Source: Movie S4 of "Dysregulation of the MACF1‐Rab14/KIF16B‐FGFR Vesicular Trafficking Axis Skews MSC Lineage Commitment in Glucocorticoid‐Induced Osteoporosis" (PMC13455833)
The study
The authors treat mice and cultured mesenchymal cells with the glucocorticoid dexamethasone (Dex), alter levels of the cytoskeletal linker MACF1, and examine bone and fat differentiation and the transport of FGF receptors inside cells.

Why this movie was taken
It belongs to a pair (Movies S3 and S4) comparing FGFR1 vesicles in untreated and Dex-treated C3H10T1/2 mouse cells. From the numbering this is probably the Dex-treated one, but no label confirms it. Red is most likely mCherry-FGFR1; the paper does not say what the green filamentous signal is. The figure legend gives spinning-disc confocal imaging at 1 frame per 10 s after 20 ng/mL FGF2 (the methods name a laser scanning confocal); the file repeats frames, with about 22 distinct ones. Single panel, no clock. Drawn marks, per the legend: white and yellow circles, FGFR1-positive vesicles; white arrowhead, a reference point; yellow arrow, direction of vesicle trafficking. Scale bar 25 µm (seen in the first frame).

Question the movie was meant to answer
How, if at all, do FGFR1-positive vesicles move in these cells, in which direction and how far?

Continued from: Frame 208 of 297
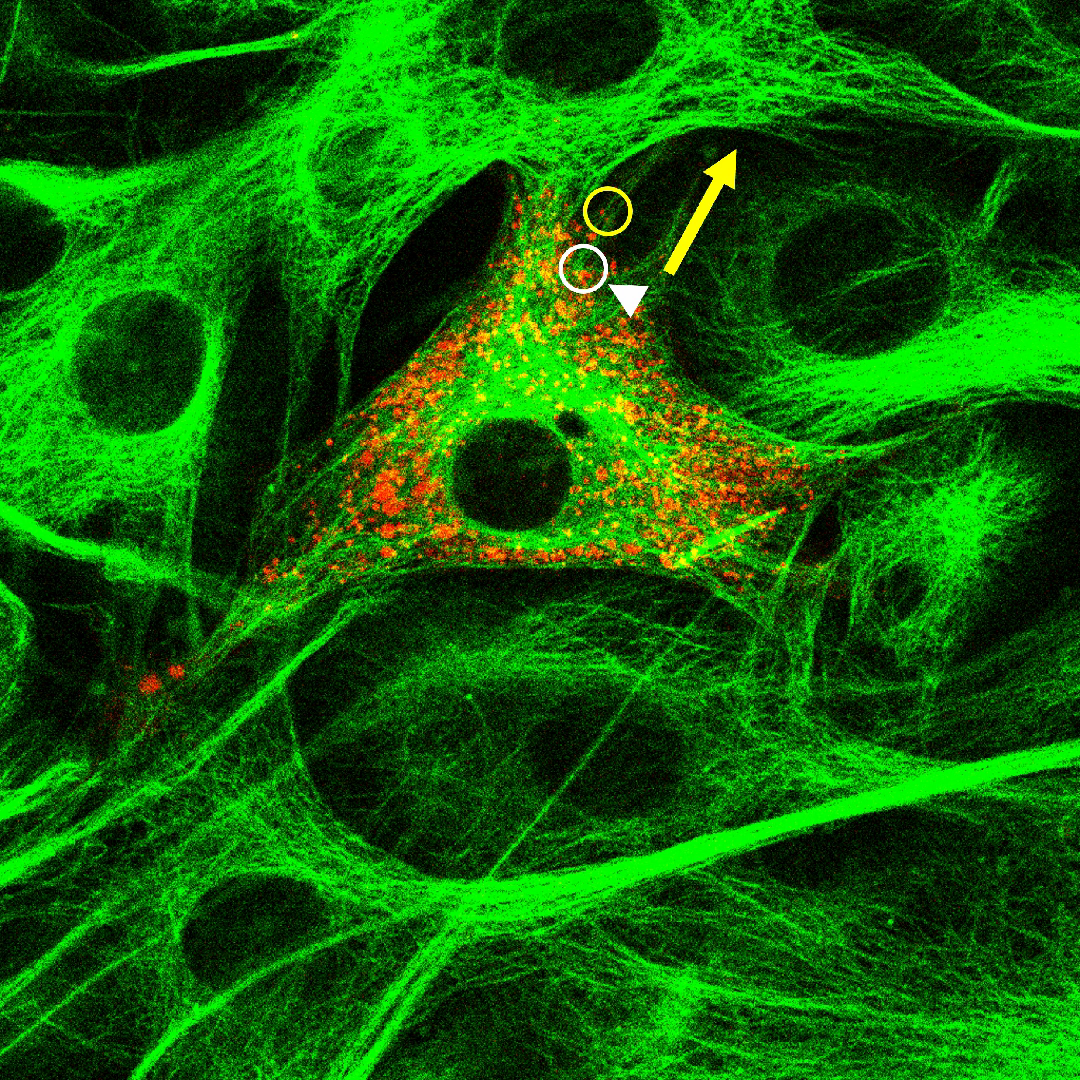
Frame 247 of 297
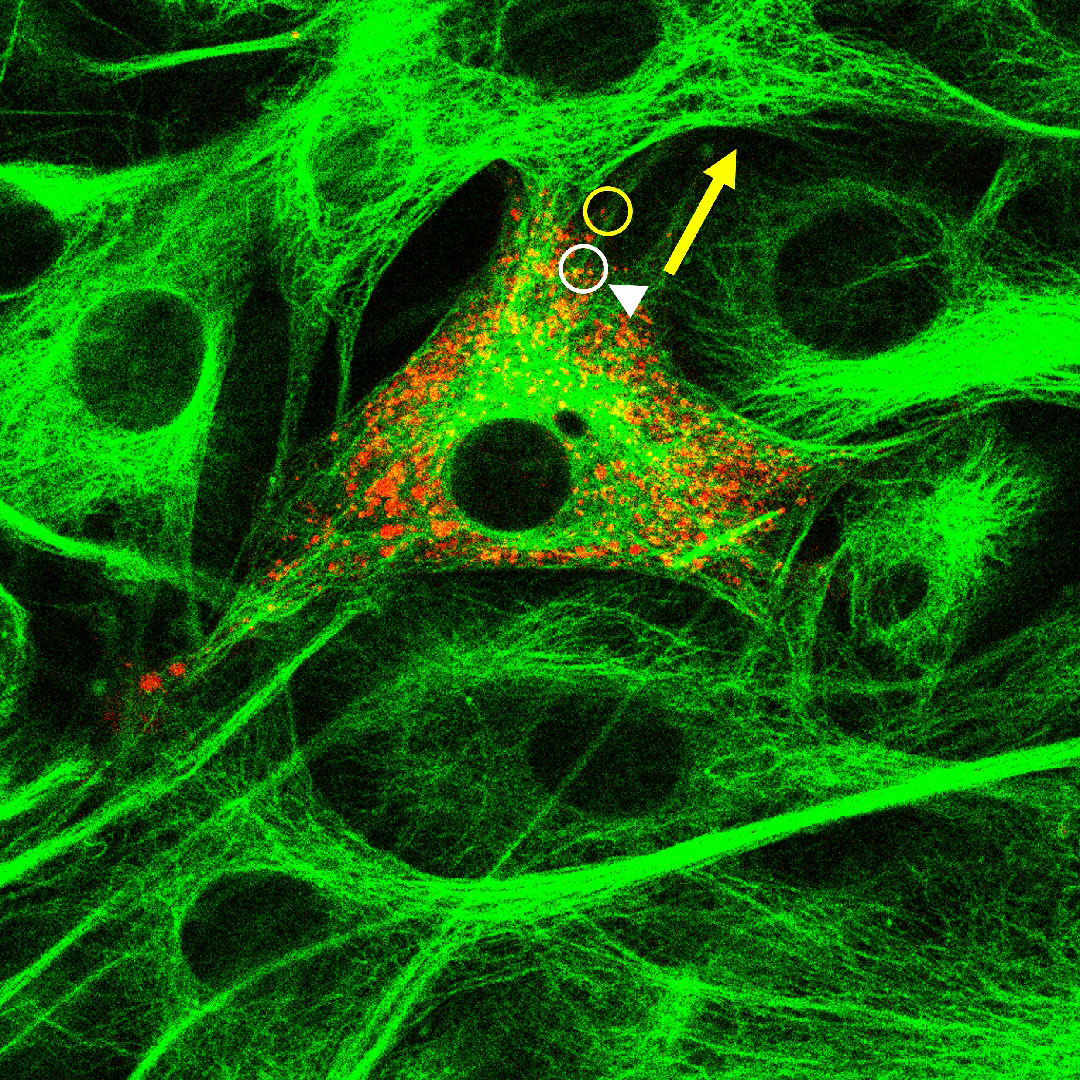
The cell now carries one FGFR1 vesicle outward, although it is not one of the circled ones. An unmarked punctum in the thin margin, beside the authors' arrow, lies on a filament running parallel to that arrow. Over probably three 10 s steps it pauses for the first, then advances about 1.1 and 1.5 µm in the next two, nearly straight along the arrow for about 2.6 µm in all. It keeps a similar brightness and nearby puncta stay put, so this is probably directed transport on the filament, presumably kinesin-driven if these are microtubules with their plus ends outward. Its mean speed, about 0.13 µm/s, is well below that of purified motors, about 0.8 µm/s for kinesin-3 (PMC10662051), so it probably moved in short runs with pauses between images.

The circled sites make no net progress. The faint yellow-circled vesicle holds its place, and the bright one it replaced has stopped just behind it. The white circle wobbles while the puncta inside stay within about half a micrometre, as expected of cargo confined by a tether, opposing motors or crowding. The nucleus and filament hub hold position, so cell movement explains neither the run nor the stalling. The perinuclear receptor pool shows no bulk redistribution: outward traffic here is rare and individual.

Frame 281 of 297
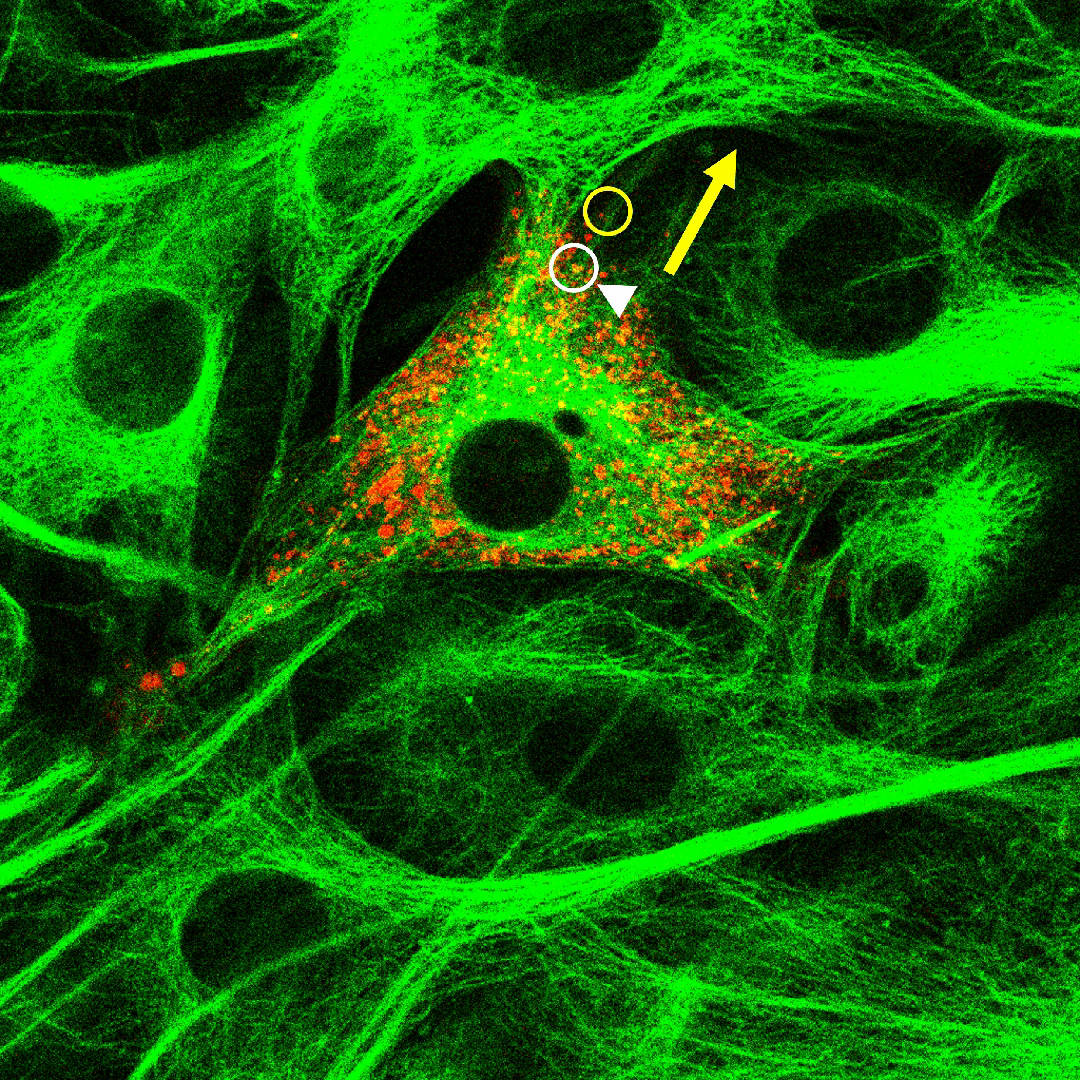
The outward-moving FGFR1 vesicle has stopped, and the cell sends no other vesicle outward. This interval probably holds only one new 10 s step, after which the last image is simply held. The unmarked vesicle in the thin margin beside the arrow stays within about 0.2 µm of where its run ended, still on the filament, so run and pause alternate in the same cargo. In purified systems, opposing motors on one vesicle produce such pauses by a transient tug-of-war (PMC10662051); here a tether or obstacle could do the same.

The white circle moves by about 0.95 µm, mainly sideways toward the filament bundle at the process axis, but the puncta around it stay nearly still, so the mark was probably recentred on a neighbouring vesicle rather than following a hop. At the yellow circle the faint punctum stays within its mark, and the brighter one behind it is also stationary. The nucleus and distal bodies hardly move. The persistent hub and tracks suggest that transport is limited by motor engagement, tethering or crowding rather than missing tracks, if these filaments are microtubules; dexamethasone's contribution remains untested here.

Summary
FGFR1, a surface receptor for FGF2, sits mostly in internal vesicles here, crowded around the nucleus and a filament hub beside it. In other cells, kinesins and dynein move such vesicles along microtubules, which these filaments probably are. The file holds 18 distinct images. If each step is 10 s, it shows about 30 s, then a probable break of unknown length, then about 130 s. Throughout, the cell kept this arrangement and showed no bulk export.

In the first 30 s (frames 1–65), the marked vesicles barely moved. Between frames 65 and 78 the filaments of many cells and several nuclei changed place at once, more than in all the 130 s that followed, so this was probably a recording gap rather than a rapid contraction. Afterwards, the bright yellow-marked vesicle crept about 2 µm toward the cell body by frame 195. A fainter one beside it probably hopped about 1.3 µm outward just before frame 195. An unmarked vesicle at the thin cell margin then moved about 2.6 µm outward (frames 221–247) and stopped.

The tracks persisted, so their wholesale loss does not explain the stalling. Weak motor engagement, opposing motors, tethering or crowding could.

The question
The movie answers this partly. Most vesicles that can be followed stay within about half a micrometre, a few move 1 to 3 µm, and they move in both directions. The clearest outward transport, 2.6 µm in about 20 s parallel to the authors' arrow, is by a vesicle outside the circles; it may have started up to 2.5 µm farther back, but that link is uncertain. The clearest inward movement is the bright vesicle's 2 µm in about 70 s.

The circles are a poor guide. They changed vesicles at frames 91 and 195, and probably at 260, and the arrowhead moved too. From start to end the white mark shifts about 2.4 µm, about 2 µm of it against the arrow, and the yellow mark ends about 0.7 µm back; neither is the track of one vesicle. In the paired Movie S3 the outer mark ends about 8 µm farther along its arrow over roughly 70 s, and part of that follows a single punctum, about 2.4 µm. Outward travel is thus seen in both movies. One cell each, without labels, cannot attribute any difference to dexamethasone, and ten-second sampling could miss fast reversals.

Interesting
First, neighbouring vesicles go opposite ways: one creeps inward while another, beside it, probably hops outward. Opposing motors on shared or adjacent tracks would explain this. I am fairly sure of the inward creep and moderately sure of the hop. Faster imaging with tracked single vesicles, with dynein or kinesin inhibited in turn, would test it.

Second, two large FGFR1-rich bodies in the far process lie about 2.3 µm closer to the cell body after the break and then creep another 0.8–1.3 µm over 130 s. Slow process retraction is the likeliest cause; I am moderately sure. Gap-free imaging of actin and adhesions while inhibiting myosin II would test this.

Third, FGFR1 compartments vary in size: many larger bodies lie in the peripheral cytoplasm, while fine puncta surround the hub. The large ones could be late endosomes, lysosomes or overexpression aggregates. I am fairly sure of the size difference but not of identity. EEA1, Rab11 and LAMP1 staining, with endogenously tagged FGFR1, would separate these possibilities. A straight rod about 10 µm long on the far side of the nucleus also persists; it could be a stable microtubule bundle, a primary cilium or a neighbour's structure, and acetylated tubulin and ARL13B would distinguish them.

